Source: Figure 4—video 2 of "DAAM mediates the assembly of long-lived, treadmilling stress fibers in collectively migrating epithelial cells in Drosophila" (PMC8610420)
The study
The authors use the Drosophila egg chamber, in which follicular epithelial cells migrate collectively along a stationary basement membrane, to study stress fibers (actomyosin bundles on the basal cell surface, aligned with the direction of migration) and their integrin-based adhesions. Egg chambers are dissected and filmed live in culture medium.

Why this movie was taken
It is a close-up of a narrow strip containing one stress fiber at the basal surface of a follicle cell, without drug treatment or gene knockdown (related figure: stage 7). Magenta is MRLC-mCherry, the myosin II regulatory light chain, marking the stress fiber; cyan is UAS-Paxillin-GFP, marking adhesions and expressed in only a subset of cells (da-Gal4). Single panel, near-TIRF microscopy, one plane every 10 s; printed clock 0 to 27 min. Image rotated 14 degrees, with the fiber running vertically. Scale bar 1 µm. Cell edges and migration direction are not marked in the frames.

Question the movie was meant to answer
How do the position and brightness of adhesions and myosin along a single stress fiber change over time?

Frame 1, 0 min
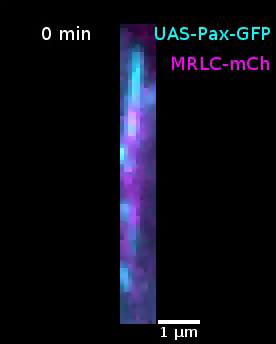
The follicle cell grips the basement membrane through a stress fiber, a contractile actin bundle on its basal surface lying parallel to the direction of migration. Myosin II, reported by MRLC-mCherry, pulls on actin, while integrin adhesions, reported by the scaffold protein paxillin, anchor the bundle to the matrix. In crawling cells generally, adhesions assemble near the front, mature under tension and disassemble toward the rear. A follicle cell must keep its hold while moving over a fixed matrix, so its fiber and anchors must be either renewed or dragged along. Following both markers along one fiber tests whether adhesions stay put, slide, grow or dissolve, and whether myosin changes with them.

At the start the fiber is already assembled and attached at several points. Paxillin is strongest in an adhesion over 1 µm long near one end, drawn out along the fiber axis as expected for an anchor under tension. Smaller paxillin clusters lie at intervals along the rest, so anchorage is not confined to the ends. Myosin runs unevenly between them, with its brightest patch just inboard of the long adhesion, partly overlapping paxillin. That end could be the cell's front, but a single frame cannot show this, nor whether the small clusters are growing or shrinking; some at the strip's edge may belong to a neighbouring fiber.

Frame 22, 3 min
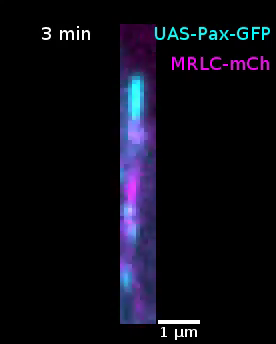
The cell is pulling in the end of the fiber that carries the long adhesion, and the adhesion slides with it instead of dissolving in place. Its outer tip travels about 0.5 µm toward the fiber's middle, slightly faster at first, and its inner end follows by nearly as much, so the plaque keeps a length of about 1 µm while its paxillin core becomes brighter and fills more of it. The clusters farther along the fiber stay within about 0.1 µm of where they were, so this is not drift of the whole field.

The diffuse paxillin haze also withdraws with the tip, leaving a region with myosin but little paxillin, probably a neighbour that does not express the transgene. A retreating cell edge makes this end more likely the rear, not the front I suggested earlier.

Myosin in the patch beside the adhesion dims by about a quarter within 2 min, then gathers again into a compact focus just inboard of the plaque. A second, brighter focus builds up mid-fiber and itself shifts about 0.5 µm away from the anchor, toward small paxillin clusters that become more distinct. Myosin therefore moves in the same direction as the anchor while those clusters stay put. Contraction there could drag the rear anchor forward, although the images do not measure force.

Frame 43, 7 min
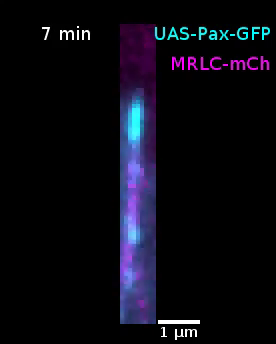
The follicle cell keeps drawing its probable rear anchor toward the fixed middle of the fiber. The adhesion's outer and inner ends both advance about 0.5–0.6 µm, so the plaque slides as a unit, and its paxillin stays bright. Sliding without loss means either that its links to the matrix slip and re-form, or that subunits join its inner side as they leave its outer side; paxillin alone cannot separate these.

The two mid-fiber clusters fuse into one by about 5 min, mostly because the nearer one shifts inward, and the joint cluster brightens to a peak near 6 min. It and the cluster beyond stay in place, so the stretch between rear anchor and mid-fiber shortens by roughly 0.5 µm.

A small patch containing myosin and weak paxillin, just inboard of the anchor, moves inward by about 0.9 µm, a little farther than the anchor behind it. It is therefore part of the moving fiber and not a contact fixed to the matrix like the clusters farther on. The stronger mid-fiber myosin focus meanwhile creeps the same way and fades by about a quarter while sliding continues, so it need not persist at full strength; the travelling patch, distributed myosin or the cell's forward movement may supply the pull.

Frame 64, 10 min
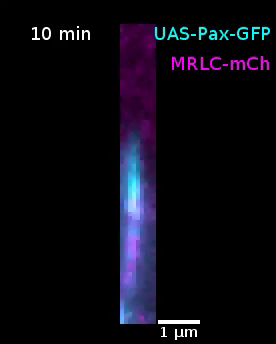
The follicle cell's rear anchor now changes from sliding as a plaque to being handed over to a patch ahead of it. Until about 9 min the plaque slides inward and stays bright, and the small paxillin- and myosin-containing patch travels ahead of it, roughly 1.5 µm from the plaque's outer tip. Paxillin then strengthens between the two, so that they become continuous, and fades in the outer part. Between 9 and 10 min the brightest point shifts inward by about 1.1 µm, onto the position of the travelling patch, while a dim tail remains behind. The tip itself moves only about 0.4 µm in that minute, so this fast step is mainly redistribution: the outer portion probably disassembles as paxillin accumulates at the next moving site on the same fiber. Whether the same molecules move or fresh ones arrive from the cytoplasm cannot be told.

Myosin overlaps the inner end of the remodelled adhesion, consistent with the bundle re-anchoring there, although force is not measured.

The mid-fiber clusters I used as fixed references dim where they stand, so they behave as temporary contacts. Meanwhile a new paxillin cluster appears at the far end of the strip from about 9 min and roughly doubles in brightness by 10 min, so the cell is also adding contacts ahead of its rear. The retreating paxillin haze still fits a cell rear.

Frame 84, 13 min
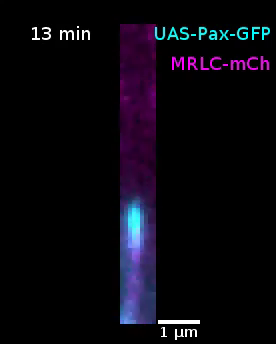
The follicle cell finishes clearing the outer part of its rear anchor, then draws the remaining plaque farther inward. The dim paxillin tail is still present just after 11 min but nearly gone before 12 min, while the inner end barely moves at first: disassembly of the outermost adhesion. Both ends then advance, carrying the inner end about 0.7 µm overall, and the plaque stays bright and compact, roughly 1 µm long. Remodelling was therefore not the start of its loss. Paxillin may be recycled from the tail or recruited from the cytoplasm; the images cannot separate these, or sliding from inner growth.

A myosin focus travels with the plaque, about 0.4–0.5 µm inboard of its brightest paxillin, and dims only modestly on the way. It overlaps the plaque's inner end, where the fiber probably attaches, so adhesion and myosin move as one assembly. The recently formed paxillin cluster at the far end of the strip stays put, so the fiber segment between shortens. The paxillin haze retreats with the anchor, further supporting a trailing edge.

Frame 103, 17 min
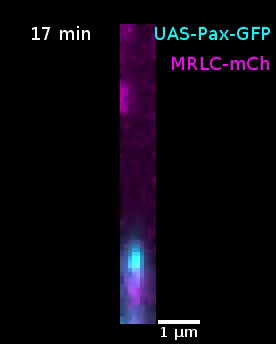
The follicle cell keeps drawing in its rear anchor, and the anchor now begins to shrink. Until about 15 min both ends of the plaque advance together, by roughly 0.3–0.4 µm, with little change in length. Afterward the outer end speeds up while the inner end keeps about its earlier pace, cutting the plaque from about 1 µm to 0.7 µm, and its bright paxillin core becomes smaller. Paxillin is probably being lost from the outer side faster than it is added on the inner side. This could be the start of final disassembly, although the plaque recovered from earlier remodelling.

Myosin just inboard of the anchor keeps travelling with it and becomes slightly stronger, by about a fifth, while the plaque shrinks. The anchor advances throughout, so no separate build-up of myosin precedes each step. The modest gain may reflect more pull, or simply the same myosin concentrating as the fiber shortens.

Behind the retreating paxillin haze, a myosin patch without paxillin brightens at the strip's edge, probably in the following, non-expressing neighbour.

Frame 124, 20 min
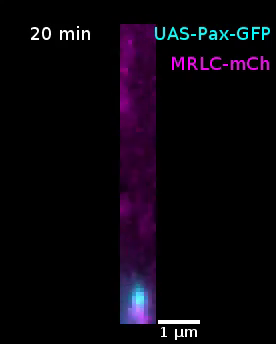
The follicle cell keeps dragging its rear anchor forward as the anchor gets smaller. The paxillin core advances about 0.9 µm in just over 3 min, steadily rather than in jumps, while the plaque shortens from about 0.7 to 0.5 µm and looks slightly weaker by 20 min. Shrinkage has therefore not released the fiber: paxillin is probably lost faster than it is replaced, while enough links remain to keep the adhesion attached as it slides.

Myosin stays just inboard throughout, and the gap between it and the paxillin core roughly halves until the two abut and partly overlap. The travelling myosin brightens as the anchor shrinks, so loss of paxillin is not accompanied by loss of motor from this end of the fiber. Both are now near the strip's limit, so the fiber's remaining length and front anchor cannot be judged.

Behind the retreating paxillin haze, the probable neighbour's myosin patch fades and spreads, without a paxillin adhesion appearing beside it.

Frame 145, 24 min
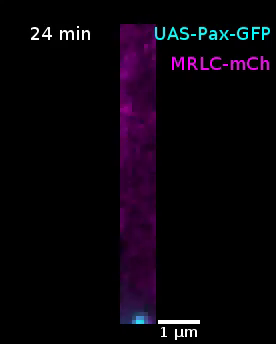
The follicle cell keeps pulling its rear anchor forward, and has now drawn almost all of the original fiber region out of view. The paxillin plaque's outer end advances about 0.65–0.7 µm, mostly before 22 min, then barely moves before creeping on. The pull or the rate of outer-side disassembly therefore probably varies even late in retraction. The core stays bright until about 23 min, so the anchor is not simply dissolving. The smaller remnant at 24 min is cut off by the strip's limit, and the shrinkage noted earlier can no longer be followed.

Myosin still overlaps the plaque's inner side at 21 min, then is largely lost from view as the paxillin core advances into its place. It may have moved inward with the fiber or dispersed.

Behind the retreating paxillin haze, weak myosin foci flicker without paxillin, as expected if a non-expressing neighbour has moved in; its adhesions would be invisible here.

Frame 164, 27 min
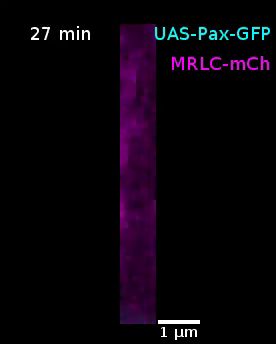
The follicle cell's rear end now leaves the viewed strip. The paxillin remnant holds its place and brightness until about 24.5 min, loses more than half its signal by 25 min to become a dim spot at nearly the same site, and is almost gone by about 26 min, with only faint haze left. This resembles the earlier handover, when a bright core appeared farther in and the outer part faded as a tail. Inside the strip, final disassembly would look the same. The wider companion movie of the same cell favours a handover: a larger adhesion already lies about 0.7 µm farther along the fiber, and the remnant dims into its tail while that adhesion becomes the rearmost anchor.

Over the whole movie, the rear end of the fiber was carried several micrometres by sliding, outer-side loss and at least one handover to a patch moving ahead of the plaque, while the small mid-fiber contacts stayed in place and faded. The fiber's front is not visible in the strip, so its renewal there cannot be judged.

Behind the retreating cell, weak myosin patches shift and flicker without forming a stable bundle in this plane. They fit a following neighbour that lacks the paxillin transgene, but do not show that it is building a new stress fiber.

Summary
A follicle cell crawls over a fixed basement membrane while stress fibers, pulled by myosin II and anchored by integrin adhesions, hold its basal surface. This cell kept hold at its rear through an anchor that moved inward with the fiber while small contacts stayed in place and faded. At 0 min the fiber carried a paxillin plaque about 1 µm long plus smaller clusters. From 0 to 9 min the plaque slid inward at about 0.2 µm per minute with little change in length, becoming brighter at first, and a small patch of myosin and paxillin travelled ahead of it. Between 9 and 10 min paxillin shifted about 1 µm inward onto that moving patch, leaving a tail that was nearly gone before 12 min. The new plaque advanced faster, at about 0.3 µm per minute, kept its length until about 15 min, and shrank from about 1 to 0.5 µm by 20 min while still moving. In all, the bright core moved about 5 µm in 20 min, roughly 0.25 µm per minute. It reached the strip's limit by 24 min and was almost gone by about 26 min. The paxillin haze retreated with it, as expected of a trailing cell edge, and the wider companion movie of the same cell shows that this is the rear.

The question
Partly answered. At the rear, the adhesion moves inward by sliding, apparently helped by loss of its outer side and by a handover to a patch moving ahead. Its paxillin brightens early (0–5 min), shifts inward at 9–10 min, stays bright at 13 min, and occupies a smaller plaque by 20 min. The smaller mid-fiber clusters stay fixed; two fuse and brighten near 6 min before dimming by 10 min, and a new one appears at the far end of the strip at about 9 min. Myosin is patchy along the fiber, but from about 3 min one focus travels continuously with the anchor, inboard of it and, after the handover, overlapping its inner end; it strengthens as the plaque shrinks (17–20 min). A separate mid-fiber focus peaks at 3–5 min, shifts the same way and fades. The front end is outside the strip, and myosin's causal role remains open.

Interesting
1. The rear anchor may advance by handing over to a patch already moving with the fiber. The patch kept its distance ahead of the plaque for several minutes, then became the bright core at 9–10 min as the outer plaque faded; a similar step may follow at 24–26 min. Fairly sure of the co-movement, unsure whether molecules pass between the two. Test: photoconvert paxillin in the plaque and, separately, in the patch, and image integrin alongside.

2. Shrinkage does not immediately stop sliding. The plaque roughly halved between 15 and 20 min yet kept advancing, so a few remaining links may suffice, or loss may ease movement. Fairly sure of the shrinkage, though one fiber cannot show the rule. Test: track many rear adhesions with tagged integrin and talin, comparing size with speed, and measure turnover by FRAP.

3. The vacated path holds weak, shifting myosin but no stable bundle by 27 min. The probable follower may not reuse the leading cell's track. Low confidence, because the strip is narrow and the follower probably lacks labelled paxillin. Test: film a wider field with a membrane marker and paxillin labelled in every cell.

